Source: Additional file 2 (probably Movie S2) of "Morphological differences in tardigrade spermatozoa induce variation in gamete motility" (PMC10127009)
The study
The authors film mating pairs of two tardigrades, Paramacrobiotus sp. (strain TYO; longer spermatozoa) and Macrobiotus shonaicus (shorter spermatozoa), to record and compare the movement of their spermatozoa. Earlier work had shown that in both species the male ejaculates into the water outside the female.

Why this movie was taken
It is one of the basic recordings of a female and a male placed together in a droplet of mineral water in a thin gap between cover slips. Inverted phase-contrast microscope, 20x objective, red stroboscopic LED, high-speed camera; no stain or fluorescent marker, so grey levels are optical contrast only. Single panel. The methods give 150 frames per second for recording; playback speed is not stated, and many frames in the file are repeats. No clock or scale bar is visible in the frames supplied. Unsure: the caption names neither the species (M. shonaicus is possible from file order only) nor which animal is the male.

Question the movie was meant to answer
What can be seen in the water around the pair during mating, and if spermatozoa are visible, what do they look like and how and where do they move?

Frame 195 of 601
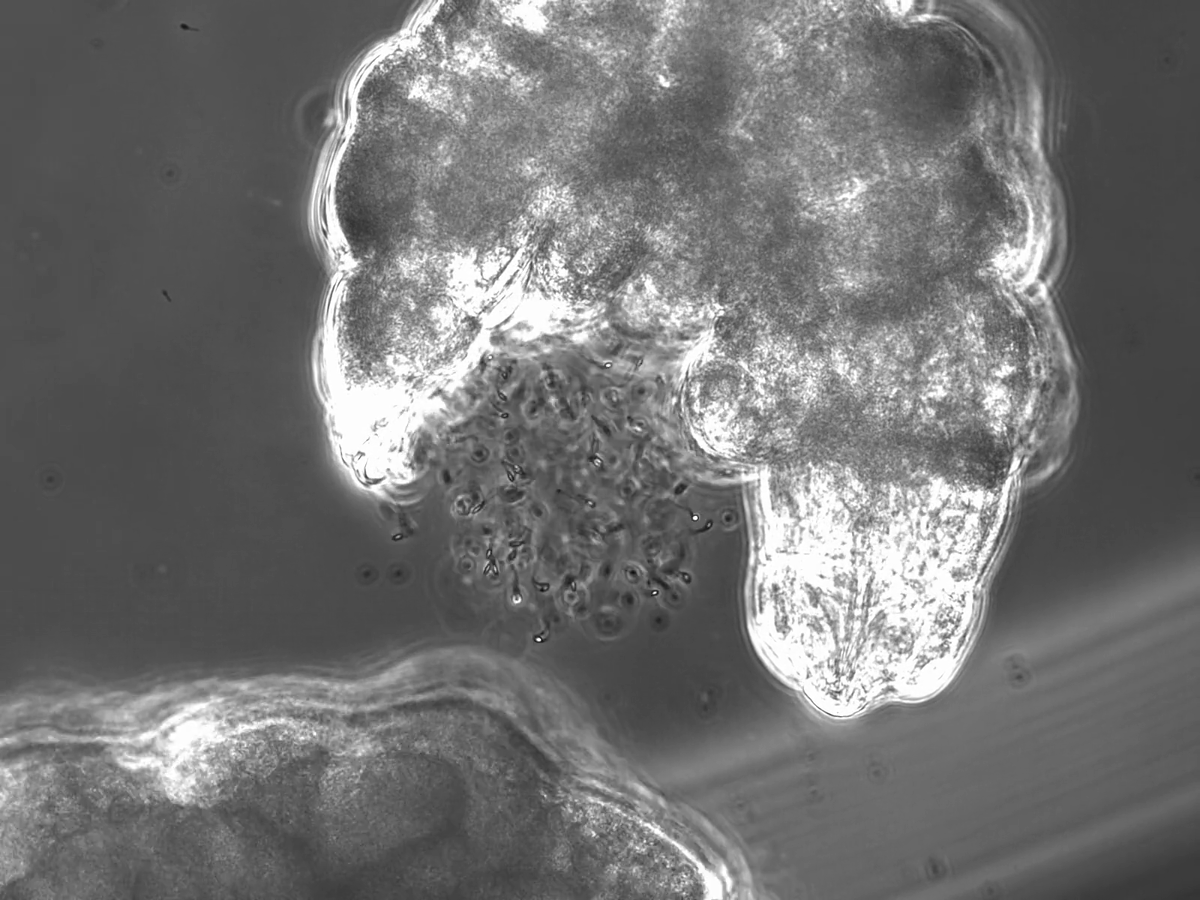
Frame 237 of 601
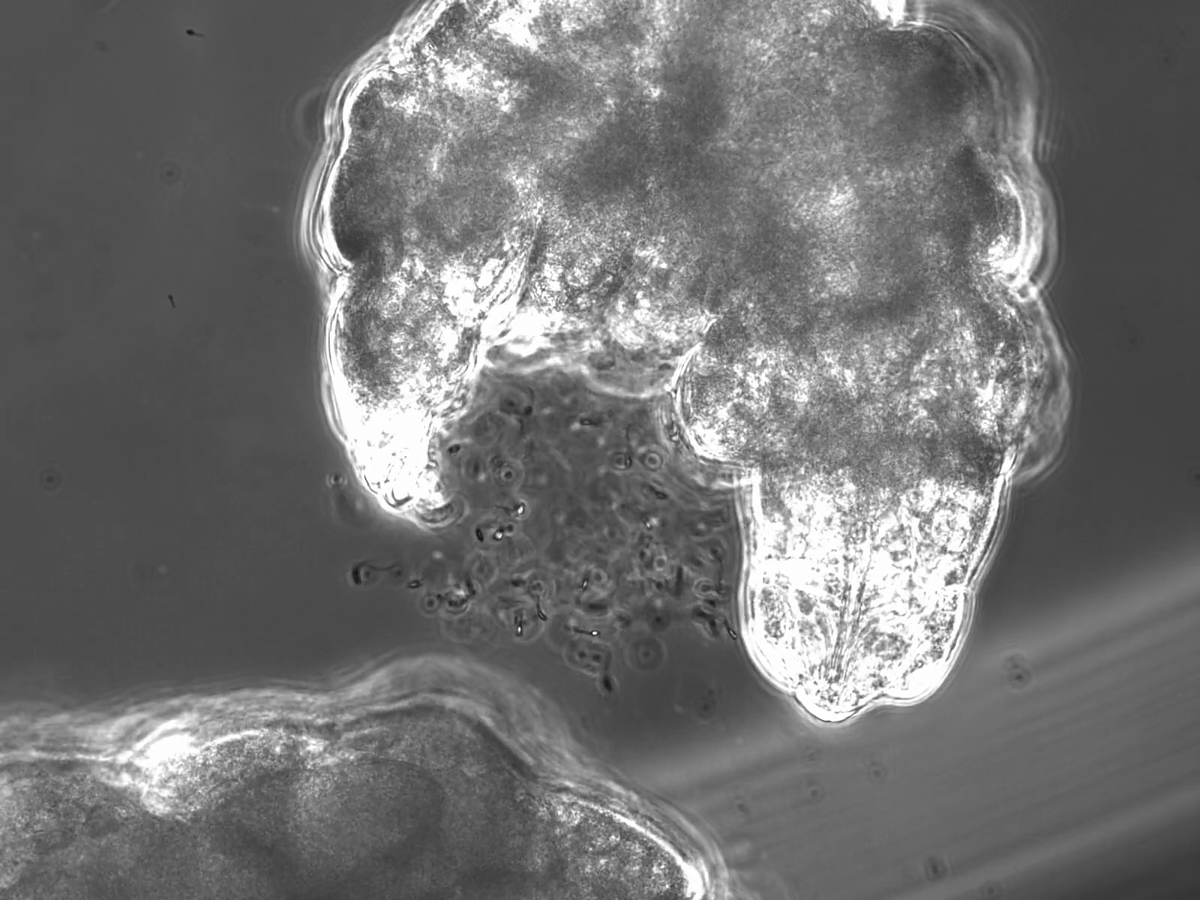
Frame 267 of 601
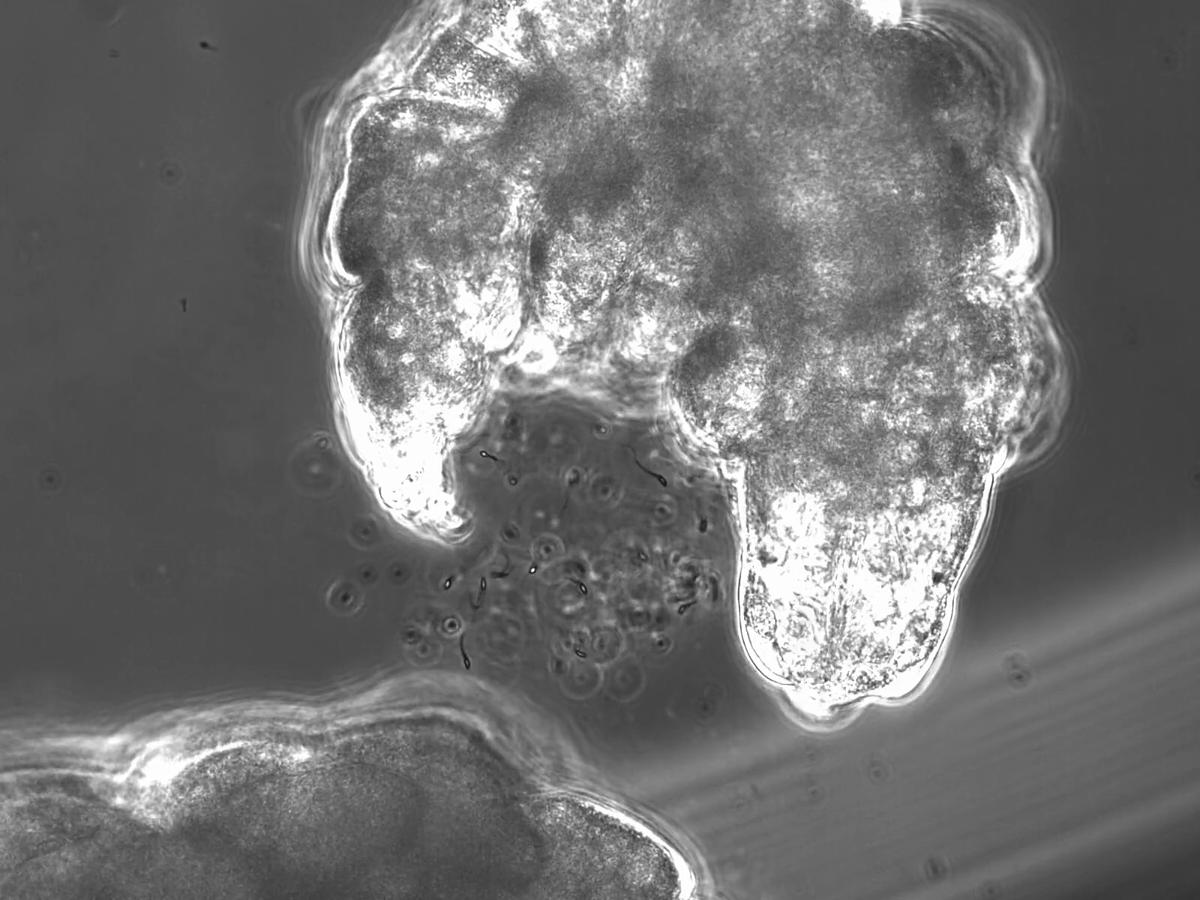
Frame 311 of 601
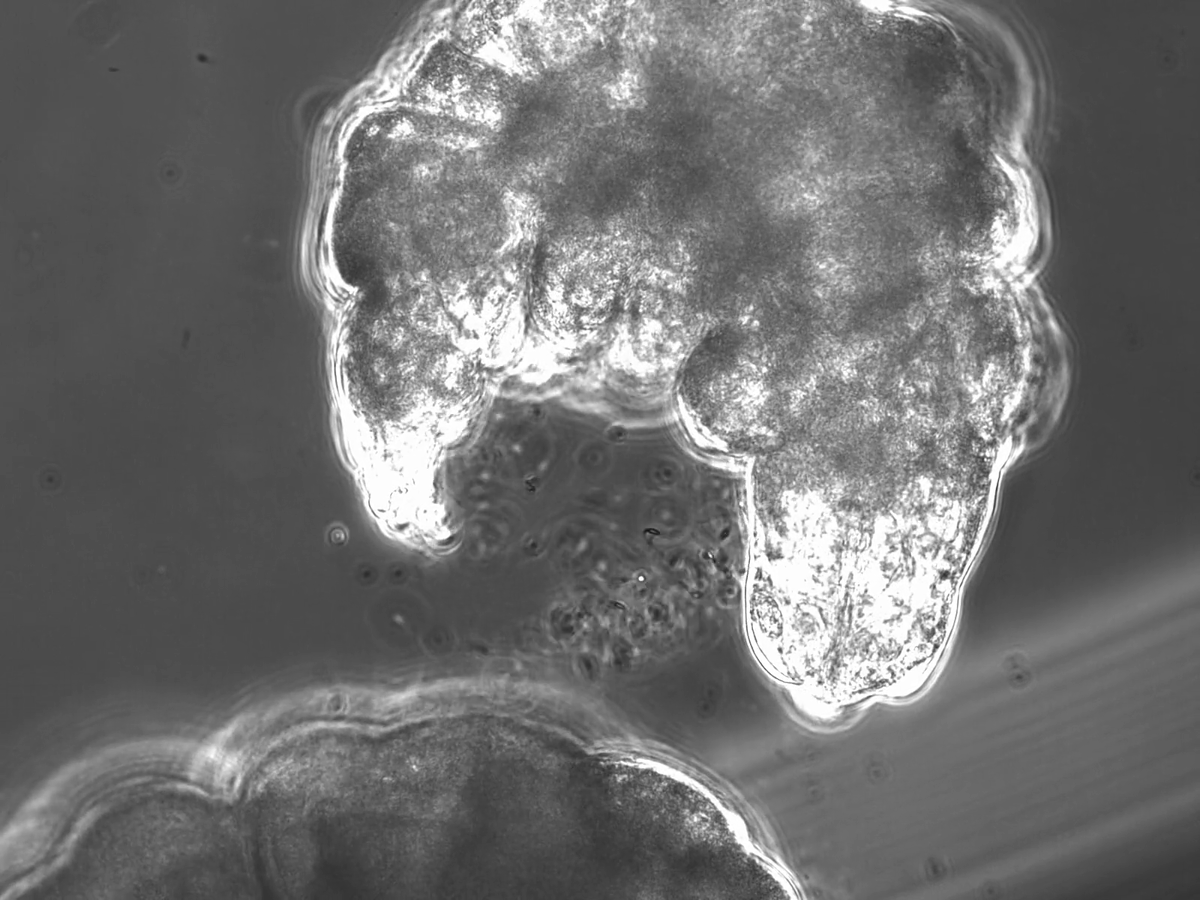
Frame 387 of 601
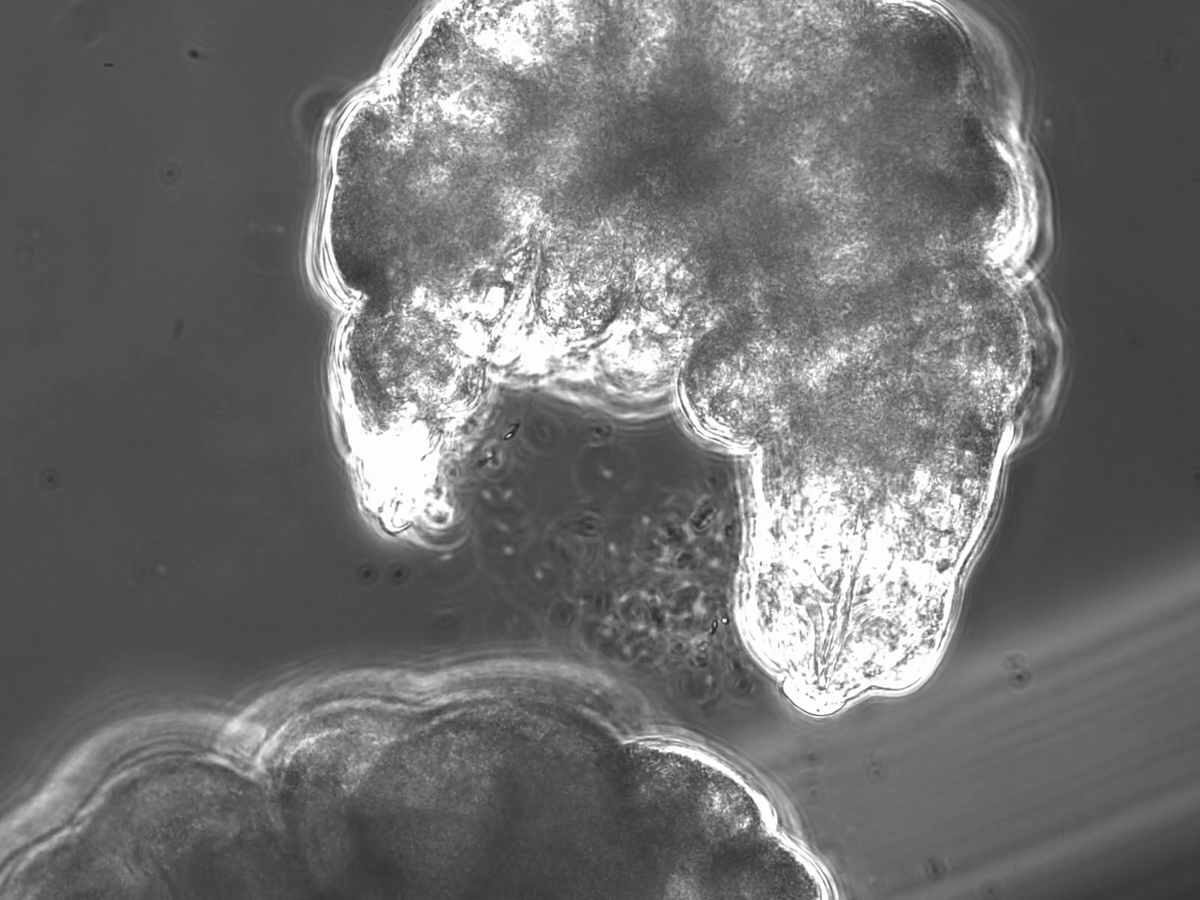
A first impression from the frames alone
The sperm begin to gather beside the male's head before the female makes her main slide. Seen: at frames 258-275 the densest part of the cloud already lies on the head side of the bay, while the end of the presumed female barely shifts between these frames. Her clear slide in that direction comes between frames 275 and 292. So water dragged by her, offered in note 13, cannot explain the start of the gathering, though it may strengthen it. Rivals: the male's body wall bulges and his leg swings inward over about frames 206-258 and could push the cloud; swimmers may follow his surface; a chemical cue from the female or the male's own head is possible but untested.

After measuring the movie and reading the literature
Sperm head toward male's head before female slides
In the one mating water-bear pair filmed this way, more tracked sperm moved toward the male's head than away before the female's main slide, and sperm disappeared from the rest of the gap; the visible number beside his head did not rise after it had first filled, and the cause is untested.

In this recording, one pair and one ejaculation, the male curls above the female and releases sperm into the bay between his hind leg and head. The first reader proposed that sperm gather beside his head before her main slide, so that water dragged by her cannot start it. The tests that would settle the cause could not be run: there are no tracer beads, no second focal plane, no repeat and no view of her cloaca.

One measurement speaks against 'gathering'. The visible signal beside the head reaches its plateau by about frames 200-231 and then stays flat or falls, while the rest of the bay loses most of its signal between frames 171 and 361. Blob counts and the shrinking dense area agree. Adding cells to the images shows that the measure is sub-linear but would register a doubling in focus. It cannot count defocused or hidden cells, and many become defocused rings.

The order of events is right. The cloud is born off-centre beside the leg, so its earliest shift is expansion. Head-side density overtakes the rest at frames 225-233 in 4 of 4 band widths, and the densest spot is on the head side by 251. Over frames 241-283, 78 of 117 tracked sperm moved toward the head and 34 away; over 361-480 there was no such bias (108 and 115 of 233). The female's slide begins at about 281-285. The shift is no faster during it and partly reverses later while she keeps sliding. Her slide did not start the shift.

The exclusion of the female is still too broad. Her upper edge rose about 40 px over frames 191-221 and fell back by 251. The male's leg swung inward over about 221-255 and his body wall descended until about 291. The leg was still over 241-283, but the body wall was not. Swimming and flow cannot be separated here; patch-wise flow was too noisy.

My reading, about 55% likely, is dispersal, then a modest head-ward drift, with loss from view everywhere except a partly walled space. What holds the patch there is inferred, not shown. The late cluster stands off the wall, which wall-following does not predict. A target on the female is possible: the paper reports most sperm at her cloaca within seconds.

The other mating movie shows no lasting patch, in a different species and geometry. None of the six figures plots the cloud. Boundary accumulation of sperm is known. This is a modest correction about timing.

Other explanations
Percentages are for contribution and overlap.
1. Drag by the female's main slide as the start: about 3%. Against: it begins at f281-285, 50-60 frames after the density ratio crosses 1; slope does not rise during it; offset falls as she moves on. Later contribution possible.
2. Earlier female movement, missed by the first reader: about 15%. For: her upper edge rises about 40 px over f191-221, falls back by f251 and her end changes shape, overlapping the crossing. Against: she is nearly still over f253-281 while the shift continues.
3. Male leg and body-wall push: about 25%. For: leg x 415 to 464 and y 497 to 540 over about f221-255; body wall from about 368 to 409 over f211-291. Against: leg slope is 0.002±0.044 px/frame over f241-283, when tracks still favour the head. The body wall does move then, so it is not excluded.
4. Focus or depth loss: about 40%. For: total signal falls to roughly half and many cells become defocused rings. Against: it does not by itself give a head-ward track bias. One focal plane cannot settle it.
5. Attraction to the female or her cloaca: about 20%. For: the paper reports sperm at the cloaca. Against: its position is not visible here; no control; no head-ward bias in f361-480.
6. Hydrodynamic clustering: about 10%, untested.

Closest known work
Nearest: PMC10127009 (opened), the same recording. Same: ejaculate released in water; sperm reach and aggregate on the female. Left as new: a head-side patch, its timing before the main slide, and the head-ward bias of tracks, in one pair.
PMC4876399 (opened, passages): bull sperm concentrate at walls and corners of microchannels. Same kind of boundary retention; differs in channel walls, species and steady state.
PMC9201749 (opened, passages): says there is some evidence of targeted sperm movement to the tardigrade female's cloaca, citing a review. Differs: no cloud dynamics.
PMC5908526 (opened, passages): simulated sperm cluster hydrodynamically with aligned flagella. Differs: simulation.
PMC5830310 (opened, passages on eyes only): species description of M. shonaicus.
PMC5466690 (search abstract only): sperm clusters in viscoelastic fluid.
Sugiura 2019 and Bingemer 2016 on tardigrade mating are cited by these papers but were not found in the search, so their content is unchecked.

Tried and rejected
Repeated frames as an artefact: rejected, all kept frames differ. Saturated or insensitive head-side measure: tested by adding cells; sub-linear but rises 41-54%. My first version, 'loss elsewhere only', was narrowed because 78 of 117 tracks favour the head in f241-283. Lagged correlation of smoothed rates: broad, drift-dominated, not used as evidence of cause. Patch-wise flow: peak correlations 0.24-0.39, too noisy for a flow claim. Two fixed dots left of the bay do not move; no free passive particles found. Automatic body-wall and leg edges jump before f145 and after f450, so only 200-345 was used. Cells moving into the area below the measuring box: small, 1.6 (f241) to 3.1 (f341) against a box fall from 43 to 23.

